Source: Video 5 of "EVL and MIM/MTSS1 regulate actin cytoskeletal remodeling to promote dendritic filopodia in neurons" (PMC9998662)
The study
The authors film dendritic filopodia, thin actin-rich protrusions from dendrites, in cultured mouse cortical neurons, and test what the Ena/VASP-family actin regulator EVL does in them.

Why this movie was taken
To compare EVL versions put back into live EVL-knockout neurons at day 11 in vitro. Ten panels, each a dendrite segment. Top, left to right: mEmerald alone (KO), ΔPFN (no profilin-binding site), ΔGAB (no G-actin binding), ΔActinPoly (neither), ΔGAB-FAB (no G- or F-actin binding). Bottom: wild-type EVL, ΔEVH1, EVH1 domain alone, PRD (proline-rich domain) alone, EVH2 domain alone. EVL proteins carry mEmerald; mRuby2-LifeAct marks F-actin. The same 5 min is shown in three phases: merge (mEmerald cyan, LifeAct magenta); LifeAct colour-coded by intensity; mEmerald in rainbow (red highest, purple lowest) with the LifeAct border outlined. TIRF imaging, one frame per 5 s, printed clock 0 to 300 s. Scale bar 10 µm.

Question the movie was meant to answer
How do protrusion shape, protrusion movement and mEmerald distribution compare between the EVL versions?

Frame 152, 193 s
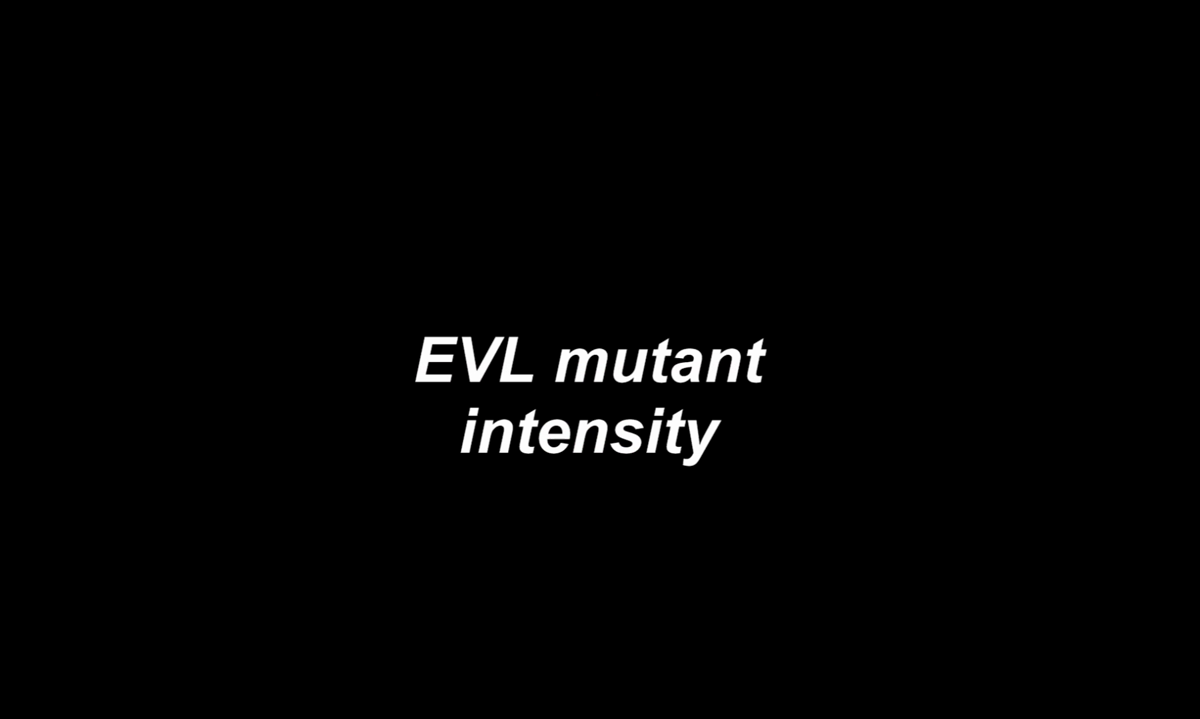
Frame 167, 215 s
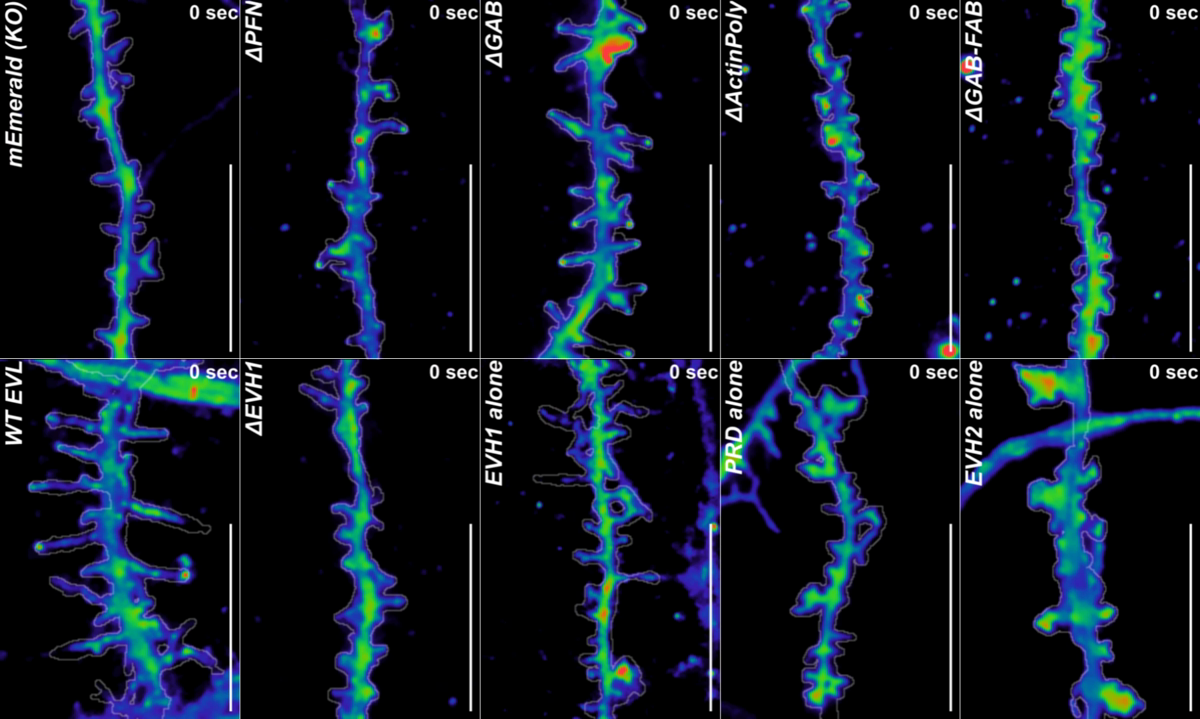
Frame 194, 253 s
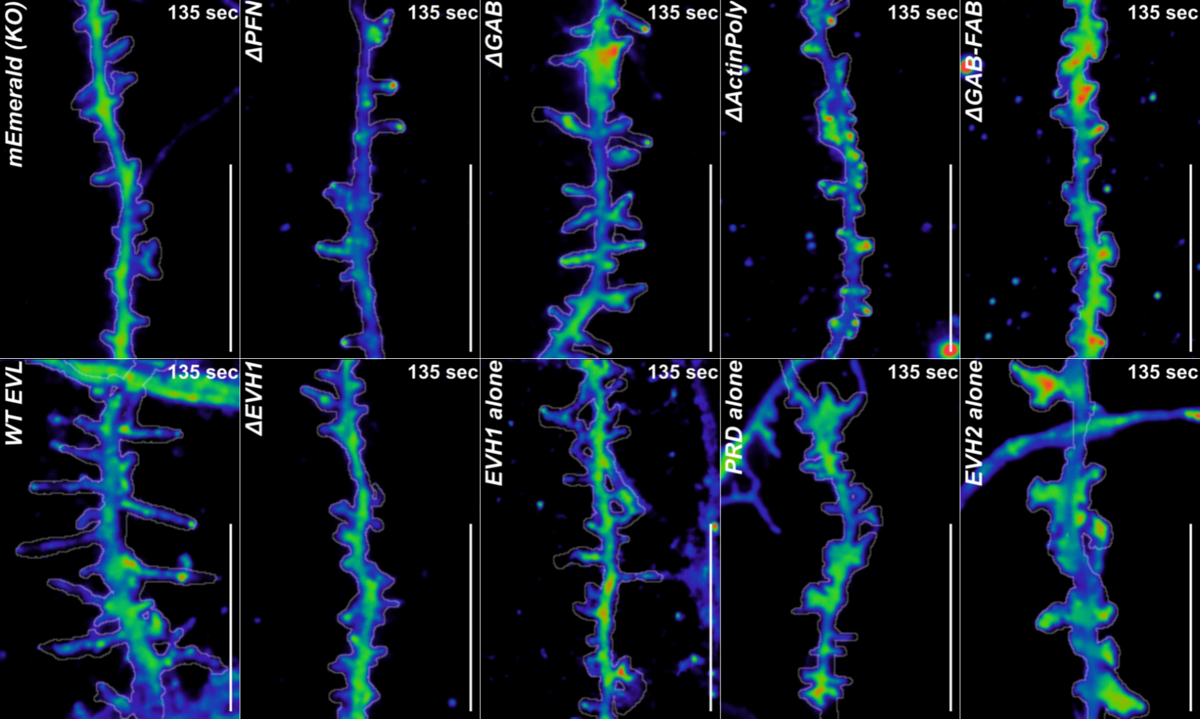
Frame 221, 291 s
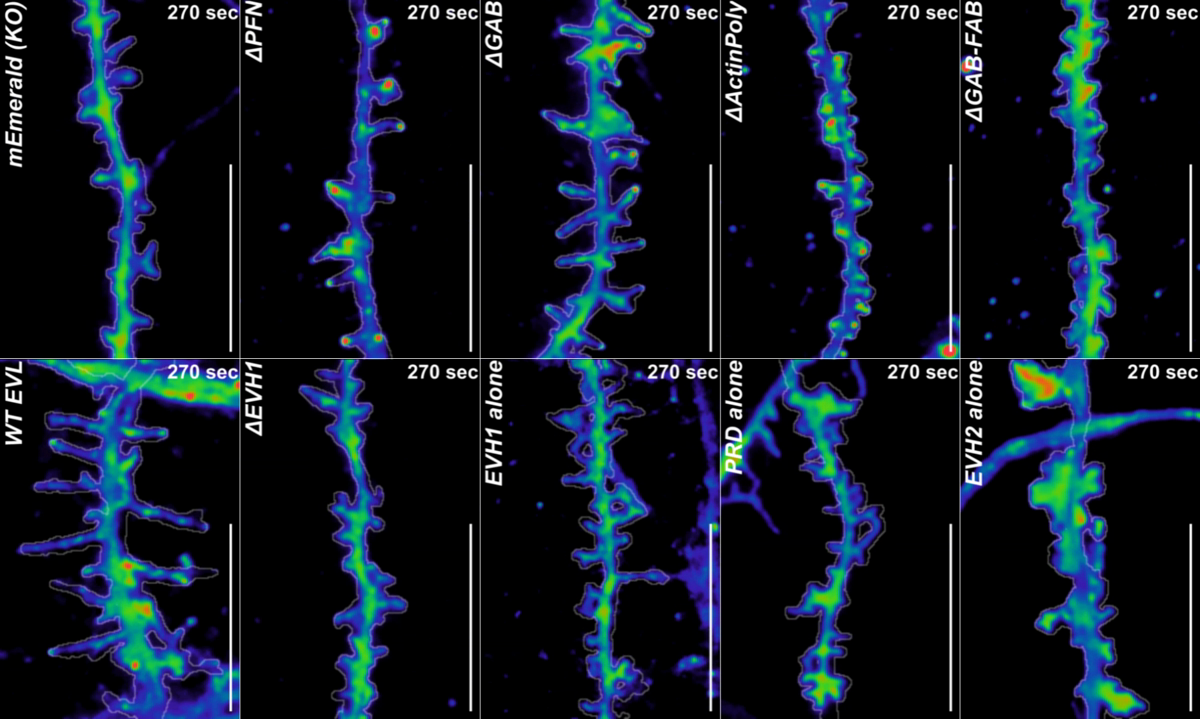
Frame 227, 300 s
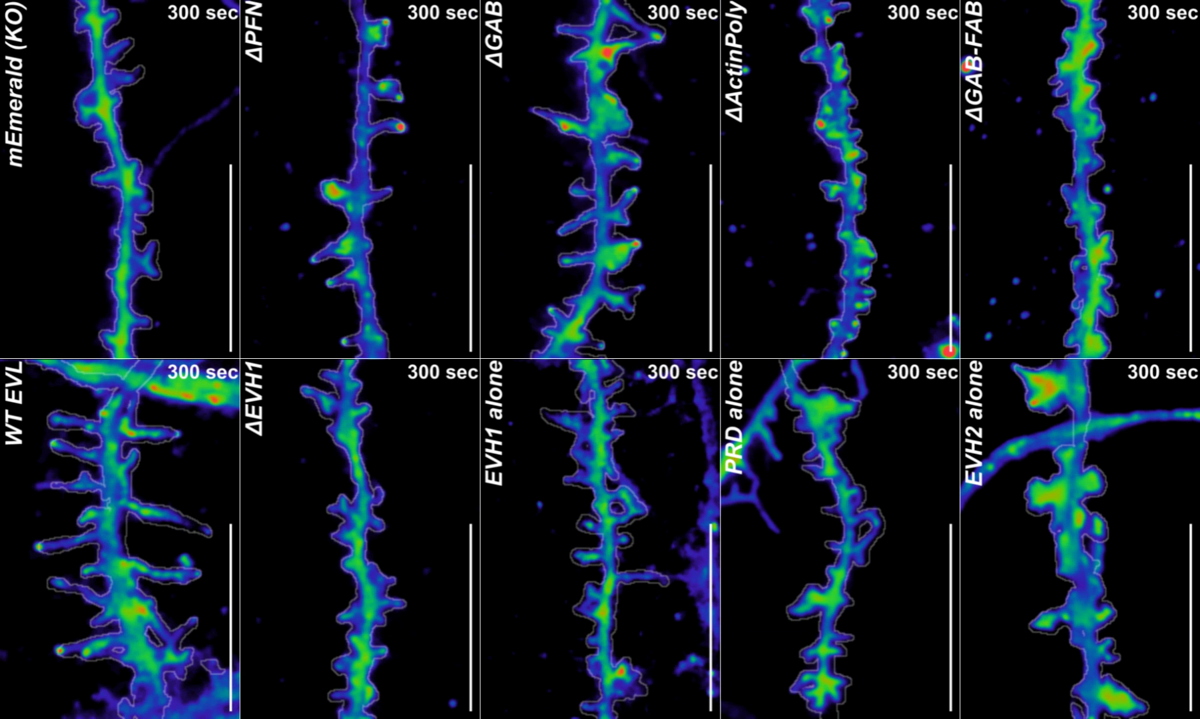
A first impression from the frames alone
The EVH1-alone ring keeps a cytoplasmic hole while its actin rim opens and closes. Seen: in LifeAct the structure is a ring at 0 s, an open hook around 50-85 s, a near ring at 105 s and a closed ring again by 205-225 s. In the sampled mEmerald frames a central gap and a surrounding band remain for most of the 300 s, including times when the actin rim is incomplete. So the cell outline seems more stable than its F-actin. Inference: this may be a protrusion looped back onto the dendrite, or even a fused or strongly adhered loop, with actin repeatedly refilling its limbs. A ruffle edge, as the notes suggested, would be expected to lose its shape as the actin turns over. A gap in mEmerald could also be membrane lifted out of the TIRF field.

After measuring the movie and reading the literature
A dendrite loop seems to open but doesn't
In one film of one dendrite, a side loop about 0.7 micrometres across keeps a dark hole in all 61 frames, and its apparent opening and closing is mostly actin in its limbs getting dimmer and brighter under a high-contrast display, while the hole itself partly fills at times.

Three tests this claim needs cannot be run on this film: a membrane marker, a view of the loop forming, and unsaturated actin signal. What follows concerns one loop on one dendrite.

On an EVL-knockout dendrite expressing only the EVH1 domain, a side loop encloses a gap about 0.7 µm wide. The first reader saw its actin rim open and close while the EVH1 signal kept a hole, and inferred that the cell outline outlasts its actin.

The hole is real. With the rainbow display converted back to intensity, an enclosed dark spot is present in 61 of 61 frames, each deeper than anything on plain shaft or empty field. Drift is about half a pixel or less.

The opening is mostly display. LifeAct is also enclosed in 61 of 61 frames. The limbs never fall below about 81 of 255; the dimmest stretch is the dendrite shaft, the loop's inner side. The ring is open in 2 frames at a threshold of 45 but 58 at 200, and brightening the 'hook' frames restores it. Against this, 3 to 5 frames do not clearly beat the worst shaft null, and a cruder counter finds the ring in 51 of 61.

Nor is the outline especially stable. Near 140-180 s actin enters the gap and the EVH1 hole shrinks from about 170 to 56 pixels, then recovers. At a fixed level the hole also vanishes at 220 and 255-260 s. Coupling is weak: hole floors correlate (r=0.72, p=0.016, uncorrected), but areas and bottlenecks do not significantly.

The best reading (about 65%) is protrusions meeting at an apex around a true gap, with actin brightness shifting between limbs and a lamella sometimes entering the gap. The mechanism is inferred. A bridge above the TIRF field remains possible, and a faint EVH1-bearing band along the outer side might be a crossing neurite. Fusion has no support.

The two-channel result repeats in none of five other movies; a larger loop in a MENA-expressing neuron is enclosed in LifeAct in 50 of 61 frames, but in EGFP-MENA in only 1. No EVH1 effect can be claimed.

Figure 5C prints this dendrite and its time trace draws the hole's edge; the passages I read do not mention it. Source Data F5 was not opened. Filopodia-filopodia contacts lasting an hour or more are already described. What is left is one fast two-channel record of a loop whose hole partly fills.

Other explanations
(1) Membrane bridge arched out of the TIRF field, or a thin EVH1-poor sheet across the gap: about 20%. FOR: TIRF loses distal structure, as the authors say in the review file; the gap partly fills at times. AGAINST: hole floor near background while nearby thin protrusions are visible. Not excluded without a membrane dye.
(2) Limbs adhering to a thin crossing neurite, as an added feature (about 25%, not exclusive). FOR: a faint mEmerald band (about 20-30 units, LifeAct falling to about 10-20) runs from shaft to apex outside the ring, with faint spots beyond the apex (also Fig. 5C). AGAINST: the mean image did not show it as a continuous axon; it may be a web of the same dendrite.
(3) True membrane fusion: under 5%. No evidence either way.
(4) Ruffle edge: about 5-10%. Disfavoured by a hole lasting 61/61 frames in one place.
(5) Display artefact: explains most of the apparent rim 'opening' (about 85%), not the mEmerald hole.

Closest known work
PMC3788765 (passages opened), PLoS One 2013, ZO-1 and dendritic filopodia: in cultured hippocampal neurons, dendritic filopodia that miss axons touch one another, most contacts lasting at least 1 h and some 1 to 24 h. Same: long-lived filopodia-filopodia contacts on dendrites, which could enclose gaps. Differs: 30 min interval, EGFP only, younger neurons, no hole or actin dynamics in a loop in the passages read. Left as new: a 5 s two-channel record of one loop whose hole partly fills. PMC9998662 (source, passages opened) prints the structure without comment in what I read. PMC4381785 and PMC5690639 (search summary only): actin patches and filopodia initiation; actin-probe side effects. Searches on self-contact fusion, loops and perforated lamellae gave nothing closer; title and abstract searches cannot prove absence.

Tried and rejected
First rainbow decode gave black pixels the red value and failed the empty-field null; corrected in a check, the only source used for mEmerald numbers (the LifeAct part of a check was not affected). Green minus 0.08 red in a check over-subtracted; a check is used only for LifeAct, and its mEmerald correlations are reported as rejected. Rim coefficients of variation rejected as a stability test because LifeAct saturates. The automatic hole count also hits panel lettering; those were discarded by position. In V2 the EGFP-MENA channel failed the closure test (1/61). The mean image did not show whether the diagonal band is an axon. The claim of a single filling episode was dropped because the fixed-level test also loses the hole at 220 and 255-260 s.

